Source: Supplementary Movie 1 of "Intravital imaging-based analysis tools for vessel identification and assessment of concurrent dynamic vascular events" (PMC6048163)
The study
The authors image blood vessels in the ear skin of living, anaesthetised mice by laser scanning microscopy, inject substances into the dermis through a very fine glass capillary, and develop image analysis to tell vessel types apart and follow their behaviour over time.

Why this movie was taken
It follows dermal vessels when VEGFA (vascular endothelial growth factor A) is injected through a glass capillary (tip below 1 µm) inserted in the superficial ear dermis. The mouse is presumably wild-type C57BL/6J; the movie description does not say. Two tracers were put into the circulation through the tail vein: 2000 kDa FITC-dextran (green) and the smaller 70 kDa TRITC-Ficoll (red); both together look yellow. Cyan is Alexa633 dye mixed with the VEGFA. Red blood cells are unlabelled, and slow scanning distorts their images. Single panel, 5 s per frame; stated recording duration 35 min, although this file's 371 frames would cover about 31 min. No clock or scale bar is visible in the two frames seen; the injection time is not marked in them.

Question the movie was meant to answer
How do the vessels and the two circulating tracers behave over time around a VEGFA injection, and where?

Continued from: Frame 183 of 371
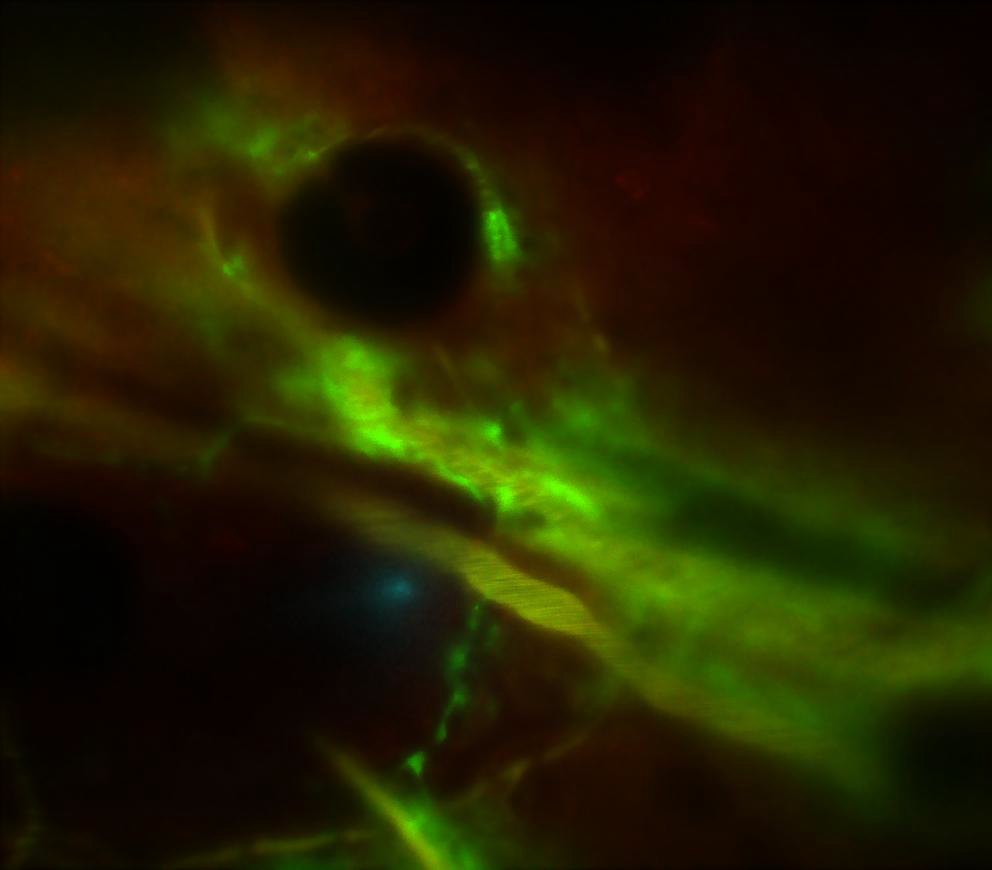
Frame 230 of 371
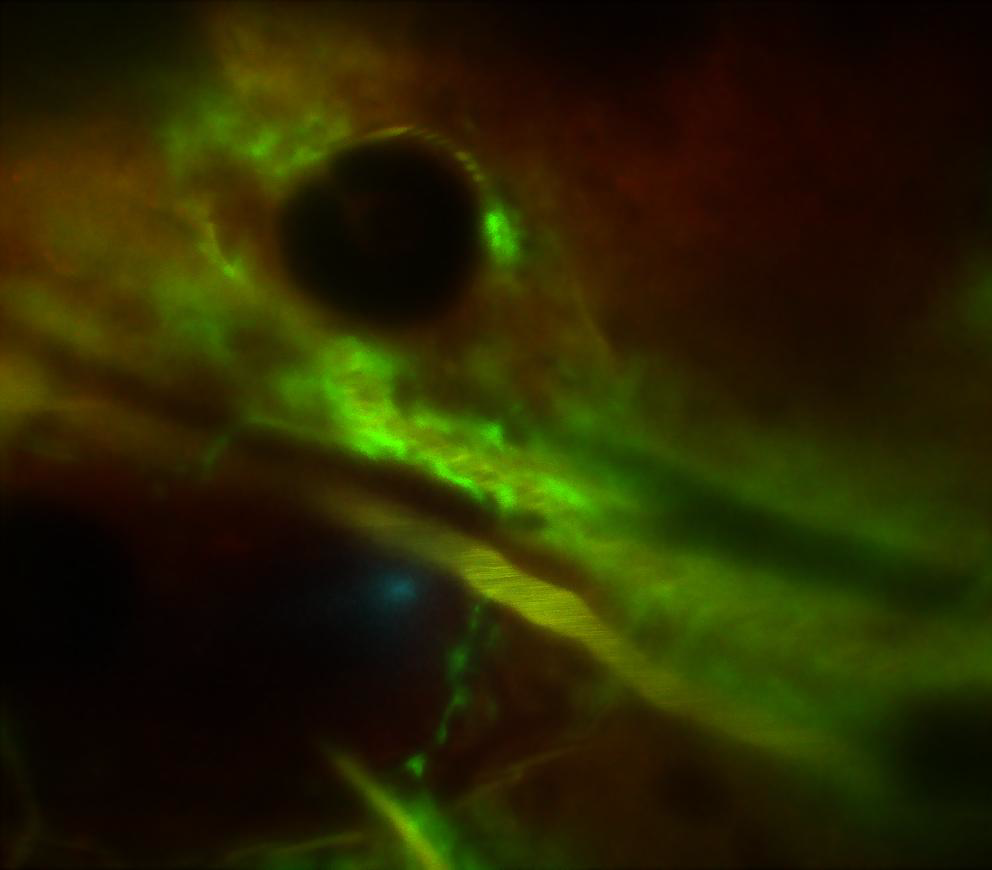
Leakage is still adding tracer to the dermis, but the deposits nearest the venule have begun to fade. Between 15:10 and 19:05 dextran signal across the extravascular tissue rises by roughly a third. Meanwhile the venule's brightest clumps stay in place but soften, and its sleeve dims slightly and evens out. Net entry or outward spread therefore continues across the dermis even as local entry at the venule slows or is outpaced by dispersal. VEGFA loss and junction resealing could explain the local slowing, but drainage, bleaching or a small focus change could look similar, so resealing is unproven.

Around the follicle, dextran widens gradually into a granular field, while the far-side clump becomes shorter and more compact. Single-file red cells still pass along the follicle capillary, so it remains perfused.

Ficoll signal rises by about 40% in dermis well beyond the follicle, where dextran is only starting to arrive, while arteriolar plasma signal does not rise. This supports escaped Ficoll spreading farther than dextran through the matrix. It does not show that the wall gaps themselves sieve by size.

The arteriole keeps its fine streaks, calibre and clump-free wall, still resisting leakage. Both tracers also appear faintly in dermis on its other side, around the neighbouring capillary, while the tissue immediately around the tip stays free of them.

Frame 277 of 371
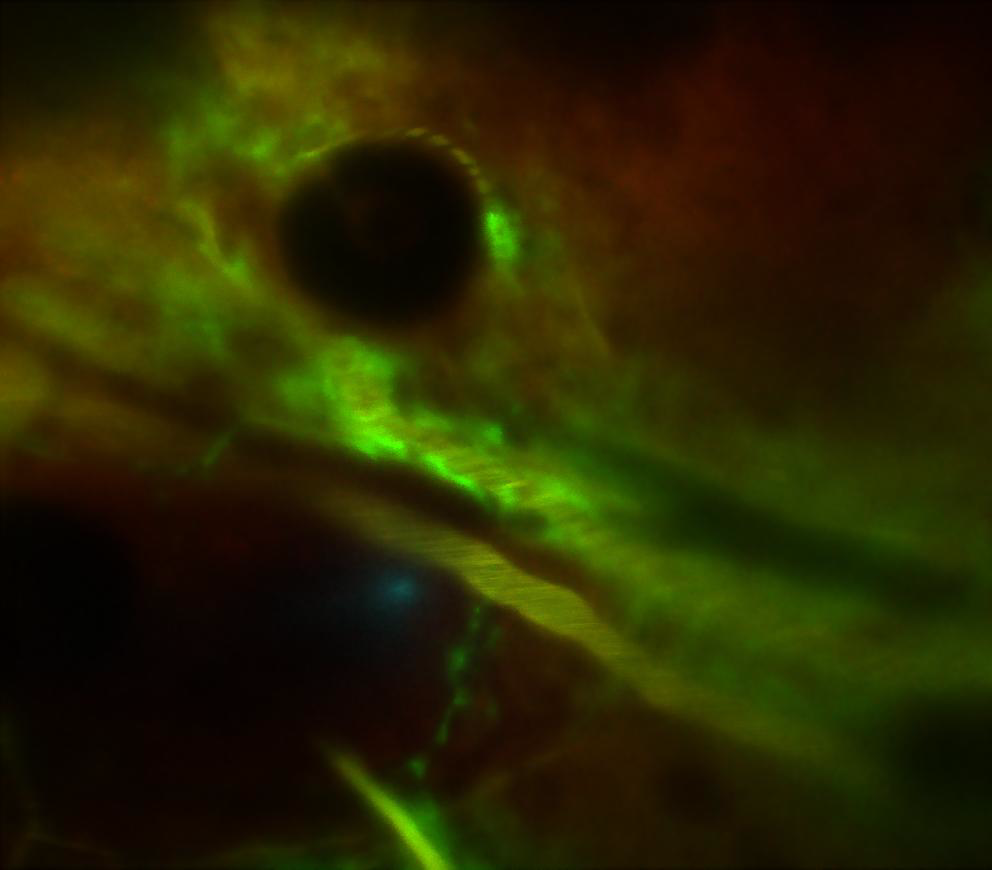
The leak has settled into a slow late phase, with total tracer in the dermis nearly level but still moving outward. From 19:05 to 23:00 the deposits around the follicle keep their places and no new focal site appears, while the venule's surroundings dim. Beyond the follicle, dextran continues to climb and Ficoll rises more slowly than before. Plasma that leaked earlier is therefore probably dispersing through the matrix. Loss of VEGFA signalling with junctions re-forming could explain the near-level total, but so could a remaining leak balanced by drainage, so it does not show whether the gaps have closed.

The venule still carries blood: slanted red-cell bands show through the dextran at its bend. They lie flatter than before injection, which argues against slowing there, although a shift toward the faster centre of the stream could also flatten them. The segment leading away from the follicle no longer shows a clear lumen, so its flow cannot be judged. The follicle capillary keeps its single-file red cells.

The arteriole flickers in streak brightness but keeps its calibre and clump-free wall. The beads in the branch near the tip dim slightly without moving, as bleaching, slow clearance or a small depth change would produce.

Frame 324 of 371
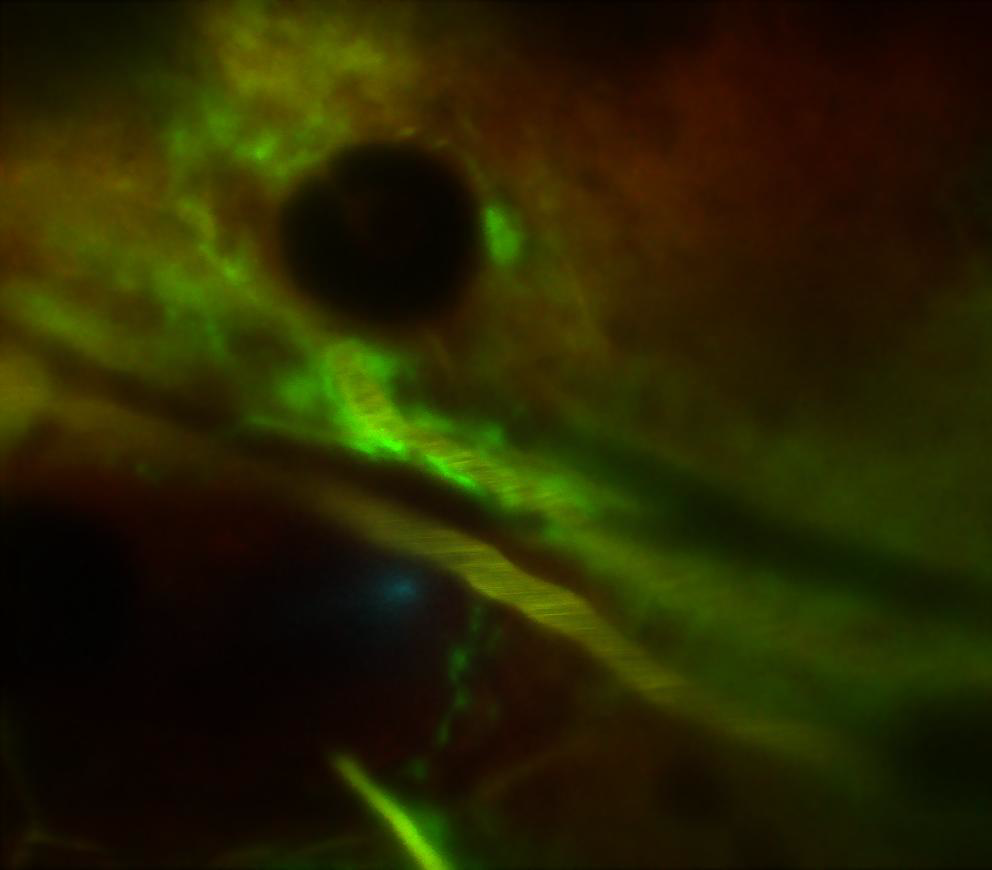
The dermis is still in the late phase of the leak, with escaped dextran retained overall but shifting away from the venule. From 23:00 to 26:55 no new focal deposit appears, and the venule's sleeve, the clump beside the follicle and the branch beads dim without moving. Over the same minutes dextran keeps rising in the dermis beyond the follicle, and the tissue total hardly changes. Bleaching alone would dim all of it, so outward spread is the likelier main cause, with focus drift or drainage possibly adding. Junction resealing remains unproven.

At the bend, dextran now borders a clearer venular lumen with slanted red-cell bands, confirming that blood passes through a vessel wrapped in extravasated tracer. The follicle capillary carries single-file cells until at least 26:15, then becomes faint by 26:55. A fine branch near the arteriole vanishes too, so a shifted plane is likelier than stopped flow.

The capillary running to the arteriole becomes clearer around 25:00 to 25:35, then fades, favouring depth over lost perfusion for its earlier dimming. The arteriole dims but keeps its streaks and clump-free wall, with no clear calibre change.

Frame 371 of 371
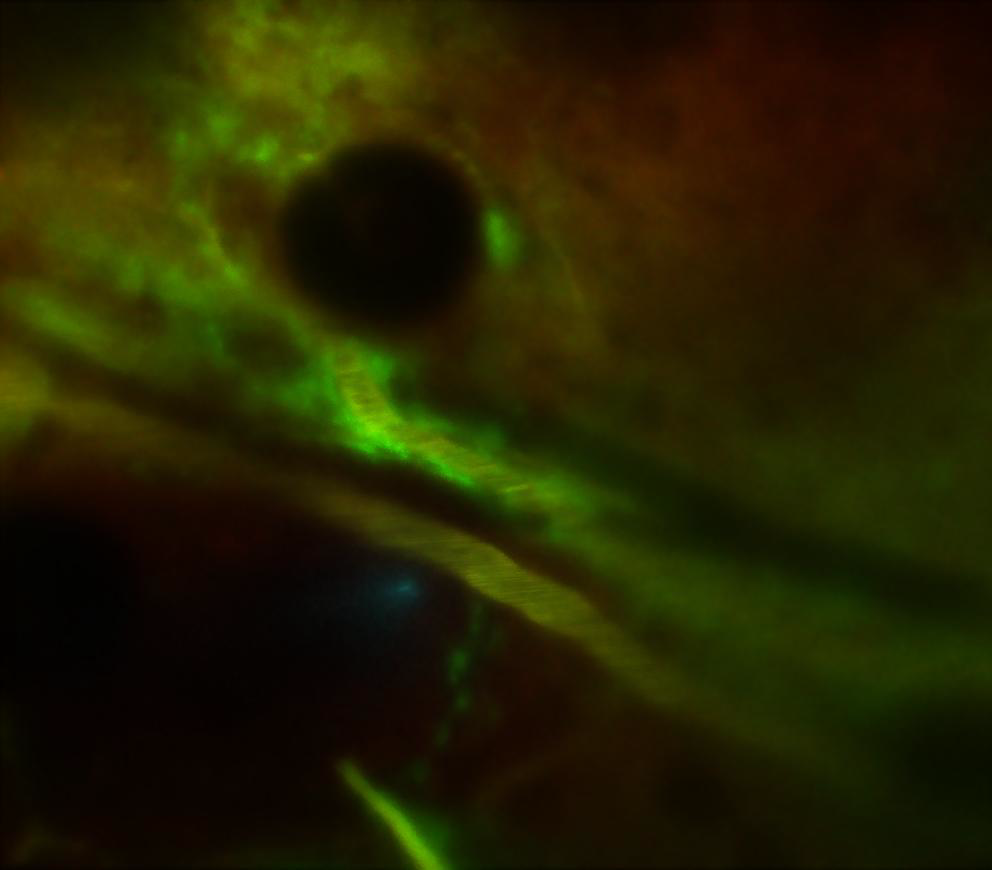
The dermis ends the movie still holding escaped plasma dextran, and its vessels show no new response from 26:55 to 30:50. Signal around the venule keeps falling while dextran beyond the follicle still creeps up, so dispersal through the matrix continues to the end. The far-side follicle clump and the branch beads soften slightly, within what drainage, bleaching or focus drift could produce. A slow residual leak or resealed junctions would both fit; fresh tracer given now could separate them.

The venule stays perfused at its bend, where fine, flat red-cell bands run inside the dextran sleeve. Parts of the follicle capillary become faintly visible again, supporting a depth shift rather than stopped flow. The arteriole keeps its streaks and clump-free wall. Brief bright stretches in it end abruptly while the tissue beside it does not change, so they are probably plasma-rich stretches of blood passing during the scan rather than constriction or movement.

Overall, leakage followed vessel type more than distance from the tip: the presumed venule and nearby capillaries leaked, while the presumed arteriole resisted. The wider Ficoll spread suggests easier movement through matrix, but does not establish size sieving at the wall.

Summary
Endothelial junctions normally keep large plasma tracers inside vessels. In other work, VEGFA opens these junctions through VEGFR2, and in mouse ear skin Claudin5-rich arterioles resist [PMC9348850]. Here both tracers are largely confined to lumens at 0:00. A dextran-rich spot appears on the narrower vessel, a presumed venule, at about 2:15, and Alexa633 bursts from the tip at 2:20 to 2:25. The capillary running past the tip then loses its blood. Wall patches multiply through 5:35 and become a broad dermal sleeve from 8:15 to 9:55, accompanied by Ficoll. The tip capillary refills at 6:40 to 7:00, leaks at once, and breaks into dextran beads from about 9:30. Follicle capillaries gain clear deposits from about 11:45, a little over nine minutes after delivery begins. Ficoll spreads farther than dextran through the dermis. Total extravascular tracer rises until about 19 to 23 min, then levels off. Signal near the venule falls while dextran beyond the follicle keeps rising to the end. Red-cell bands show the venule still perfused at its bend at 30:50. The wider vessel, a presumed arteriole, keeps its streaks, its clump-free wall and its calibre within about 10% where best focused.

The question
The movie answers this largely. It shows where and when dextran escapes: first at discrete points on the presumed venule (frames 28 to 78), then into surrounding dermis and from the capillary near the tip (frames 85 to 120), then around the follicle (frames 142 to 183). Ficoll escapes too: it rises with the sleeve and later fills distant dermis (frames 150 to 277) while plasma signal in the arteriole does not rise, so out-of-focus plasma is not the explanation. Both tracers keep circulating, and the presumed arteriole does not visibly leak (frames 1 to 371). Without a vehicle injection, the general timing fits VEGFA but cannot exclude injection pressure or injury, and the first spot slightly precedes the dye burst. Resealing, flow direction and size sieving at the wall remain unresolved.

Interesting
1. The capillary nearest the tip empties as fluid enters, refills about four minutes later, leaks within seconds to tens of seconds, then loses its plasma column. Injected fluid may have compressed it while VEGFA primed its wall, and plasma loss or red-cell packing may then have stopped flow. Confidence is high in the sequence, moderate in compression because of the tissue movement at 6:30. Vehicle injections and depth stacks would test it.

2. The dermis immediately around the tip stays free of both tracers, although tissue farther along that side of the arteriole gains some. The arteriolar sheath may block spread, or leaky vessels may be scarce near the tip. An elongated zone beside the venule also takes up less tracer than its surroundings, as a nerve bundle or dense collagen might. Confidence is high in the patterns, low in the causes. Arterial, nerve and collagen imaging, plus dextran injected directly into the dermis, would separate these.

3. Follicle capillaries leak more than nine minutes after the venule. Slow VEGFA transport or lower endothelial responsiveness could explain the delay. Confidence is moderate, since depth changes intervene. Labelled VEGFA, tips placed near the follicle, vehicle controls and VEGFR2 blockade would distinguish them.

